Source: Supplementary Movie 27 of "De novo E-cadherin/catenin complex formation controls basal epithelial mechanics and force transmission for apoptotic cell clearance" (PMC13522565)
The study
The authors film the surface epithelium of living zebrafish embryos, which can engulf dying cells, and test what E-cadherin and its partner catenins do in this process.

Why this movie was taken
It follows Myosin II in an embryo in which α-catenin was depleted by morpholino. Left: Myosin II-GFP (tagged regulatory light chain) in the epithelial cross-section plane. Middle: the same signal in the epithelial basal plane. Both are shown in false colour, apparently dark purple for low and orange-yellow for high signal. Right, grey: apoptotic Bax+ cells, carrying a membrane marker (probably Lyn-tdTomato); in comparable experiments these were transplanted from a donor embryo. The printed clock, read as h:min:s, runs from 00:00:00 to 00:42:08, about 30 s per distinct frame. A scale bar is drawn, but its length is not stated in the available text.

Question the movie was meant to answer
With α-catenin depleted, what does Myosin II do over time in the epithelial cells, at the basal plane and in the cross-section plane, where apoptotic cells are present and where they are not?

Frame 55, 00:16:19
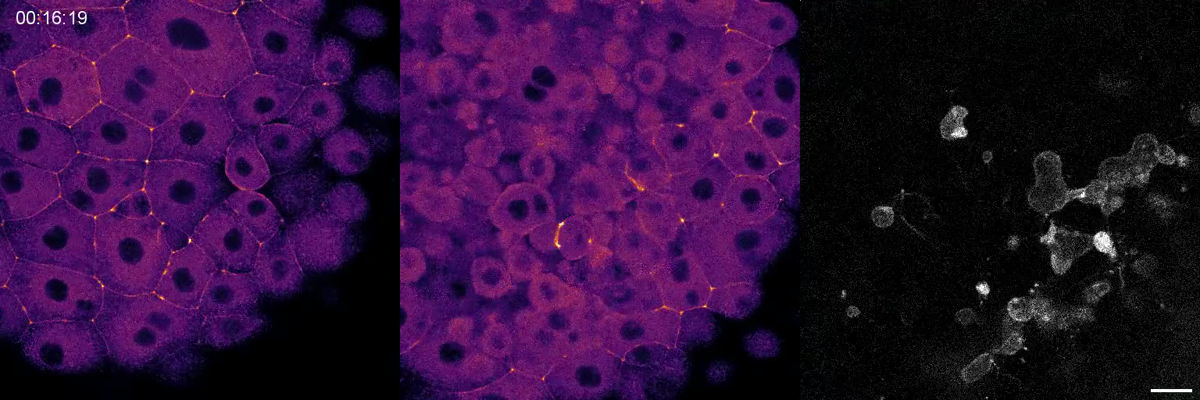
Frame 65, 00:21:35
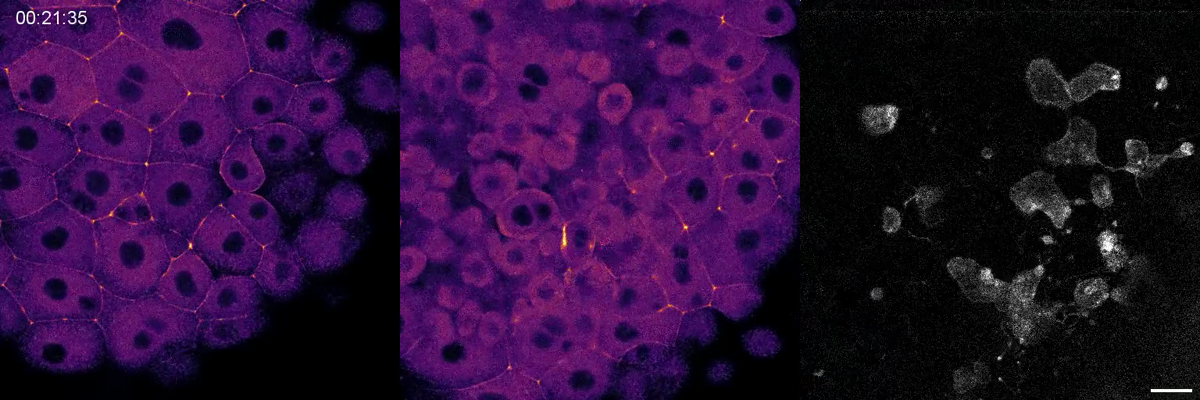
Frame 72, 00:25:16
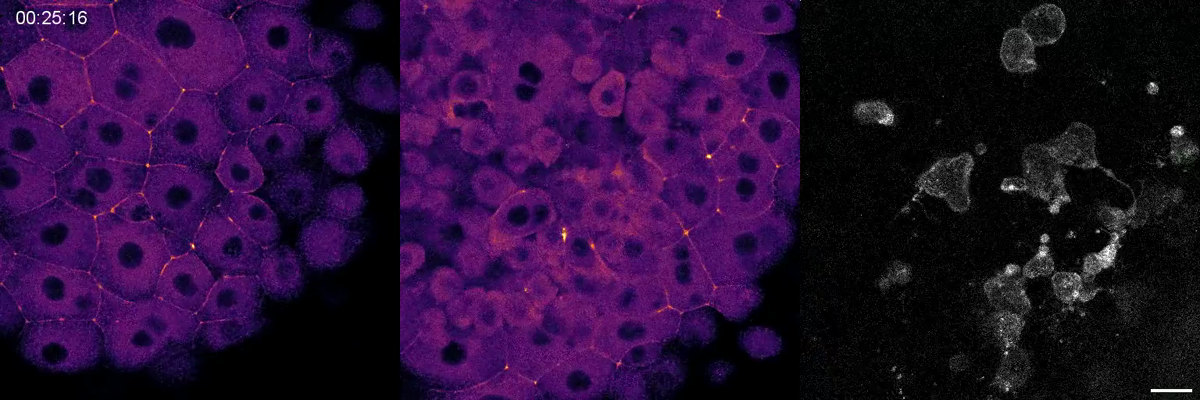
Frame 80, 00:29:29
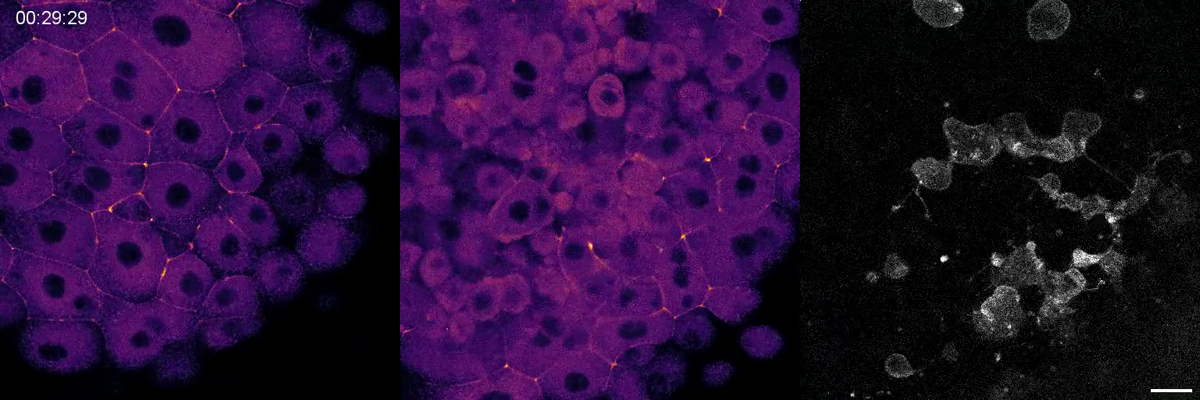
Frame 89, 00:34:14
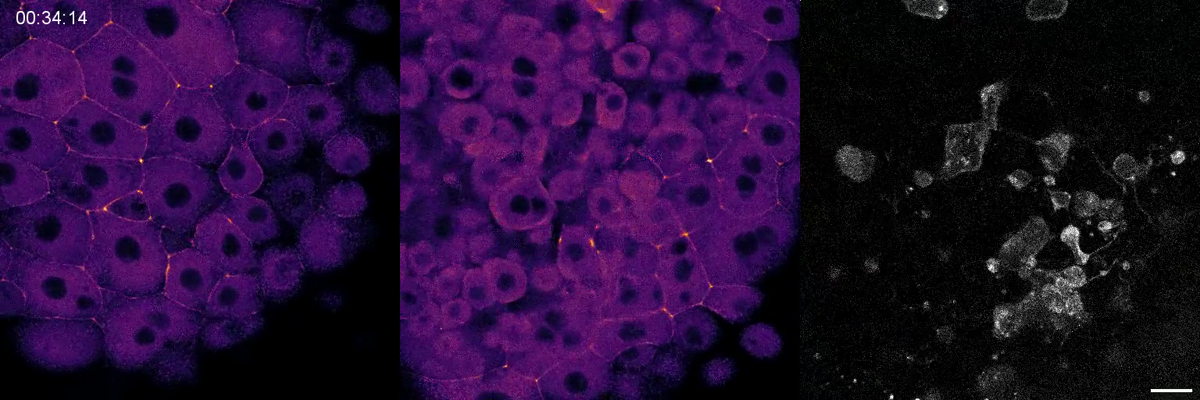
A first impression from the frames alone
A closed Myosin II ring tightens around one corpse fragment and becomes a solid patch as the fragment vanishes, despite α-catenin depletion. The lobe sits in a GFP-poor basal pocket that gains a partial Myosin II rim, then a closed ring. At 00:28:26 the ring is replaced by a solid granular patch and only a faint Bax+ haze remains. The place and order fit closure of a phagocytic cup, or constriction after it. If so, α-catenin is not strictly needed for Myosin II to gather at a cup, and depletion may instead lower how often cups form or succeed. Knockdown may also be incomplete in this cell. No new dark vesicle is seen above it, so uptake is inferred.

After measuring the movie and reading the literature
A myosin ring squeezes a corpse, uptake unproven
In one fish embryo depleted of α-catenin, a ring of the motor protein myosin forms around one dying-cell fragment beneath the skin layer and shrinks to a patch, but no skin cell is seen to contain the fragment afterwards, and a faint blur leading away suggests the grab may have failed.

What cannot be decided comes first. This is one event in one embryo, with two Myosin planes, a label carried by all cells and no measure of α-catenin in the cell concerned. Outcome, owner of the ring and cause are therefore inferences.

The event itself is real. In the upper left of the basal plane a Bax+ lobe gains a Myosin II rim: annular signal rises from 0.85-1.0 to 1.26 times nearby cytoplasm by frame 77. None of 228 other frame-by-frame corpse outlines in the movie has an equal ring. At frame 78 the lobe has left the plane and a granular Myosin patch sits in its place, fading in about two and a half minutes. There is no splice or focus jump.

Successful uptake is not shown. In the two control events examined, a rimmed void is followed by a phagosome in the cross-section plane within about 1-2.5 minutes. Here none of the lobe's size appears in 13 minutes, though nuclei and a small vacuole are readily measured; that vacuole predates the ring. In the one control event with both planes shown throughout, the patch came before the void; here it came after.

The lobe may have slipped away. A faint Bax+ signal moves left and down through frames 78-85 while the patch stays put. Its end is clear (0 of 1,598 shifted copies match), its middle is weak (32 of 1,604). Backward tracking reaches the lobe, and nothing is seen entering from the left edge, but diffuse haze was already there before the lobe vanished. Its speed, about 6 µm/min if the bar is 20 µm, fits published morphant corpses. A phagosome parked between planes, or a deep cell making the ring, remains possible.

So the first reader's point that Myosin II can gather at a corpse after α-catenin knockdown holds at this site, if the ring is epithelial. Closure does not follow from the pixels. The paper already says that α-catenin depletion leaves basal Myosin II unaltered while cup formation and engulfment fail and dispersal continues. Its Supplementary Fig. 9A shows other time points of this embryo without marking events. Myosin-II rings that squeeze and then lose a target are known in macrophages.

What is left as new is one followed ring in an α-catenin morphant whose target was not seen to be taken up. A depth series with epithelium-only Myosin, counting ring-then-release against ring-then-phagosome in control and morphant embryos, would settle it.

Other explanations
1. Cup closure and uptake (first reader), about 25%. For: ring, lobe shrinkage, Myosin fading as in control Fig. 6B; a phagosome parked between the two planes is not excluded; the local minimum in the cross-section plane falls late. Against: no lobe-sized void to frame 104.
2. Ring made by a deep cell, or deep-cell engulfment, about 12%. The label is ubiquitous (actb2) and deep cells abut the ring. Against: 0 of 228 other Bax+ outlines, many among deep cells, have an equal ring.
3. Partial bite, about 8%. A side lobule at frames 75-76 is gone at 77. Against: the only nearby vacuole predates the ring.
4. Focus, drift or splice artefact, about 2%; neighbours hold steady.
Remainder: outcomes not listed. All are judgements.

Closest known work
PMC8585483 (opened): macrophages form myosin-II rings on soft beads, squeeze, and often release them by 'popping' (about 24%) or attempt partial eating (about 14%). Same: myosin ring, then possible loss. Differs: cultured professional phagocytes, Fc receptor, no catenin depletion.
PMC13522565 (source, opened): control Myosin at cups; α-catenin loss leaves Myosin unaltered; no ring event described in the morphant.
Not opened, abstract openings only: PMC9704538, PMC9485704 (myosin-II and retinal epithelial cup closure), PMC5380344 (transient RhoA at the cup).
Left as new: one followed example of a ring on a corpse in an α-catenin morphant, with uptake not seen.

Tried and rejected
- Repeated frames, splice, focus jump: none at frames 70-79.
- Nearby vacuole as the new phagosome: present before the ring and too small.
- Bax+ body at (54,158), frames 85-89, as the returning lobe: it comes from the right-hand chain.
- A body entering from the left edge as source of the late signal: the strip at x = 3-15 does not brighten ahead of x = 15-35 (it peaks at frame 86, after 84-85), so no entry from the left is seen; earlier diffuse haze there remains unexplained.
- First disc-maximum null: contaminated by bright cells, not used.
- Haze as pure noise: unlikely for 83-85, not firmly excluded for 79-82.

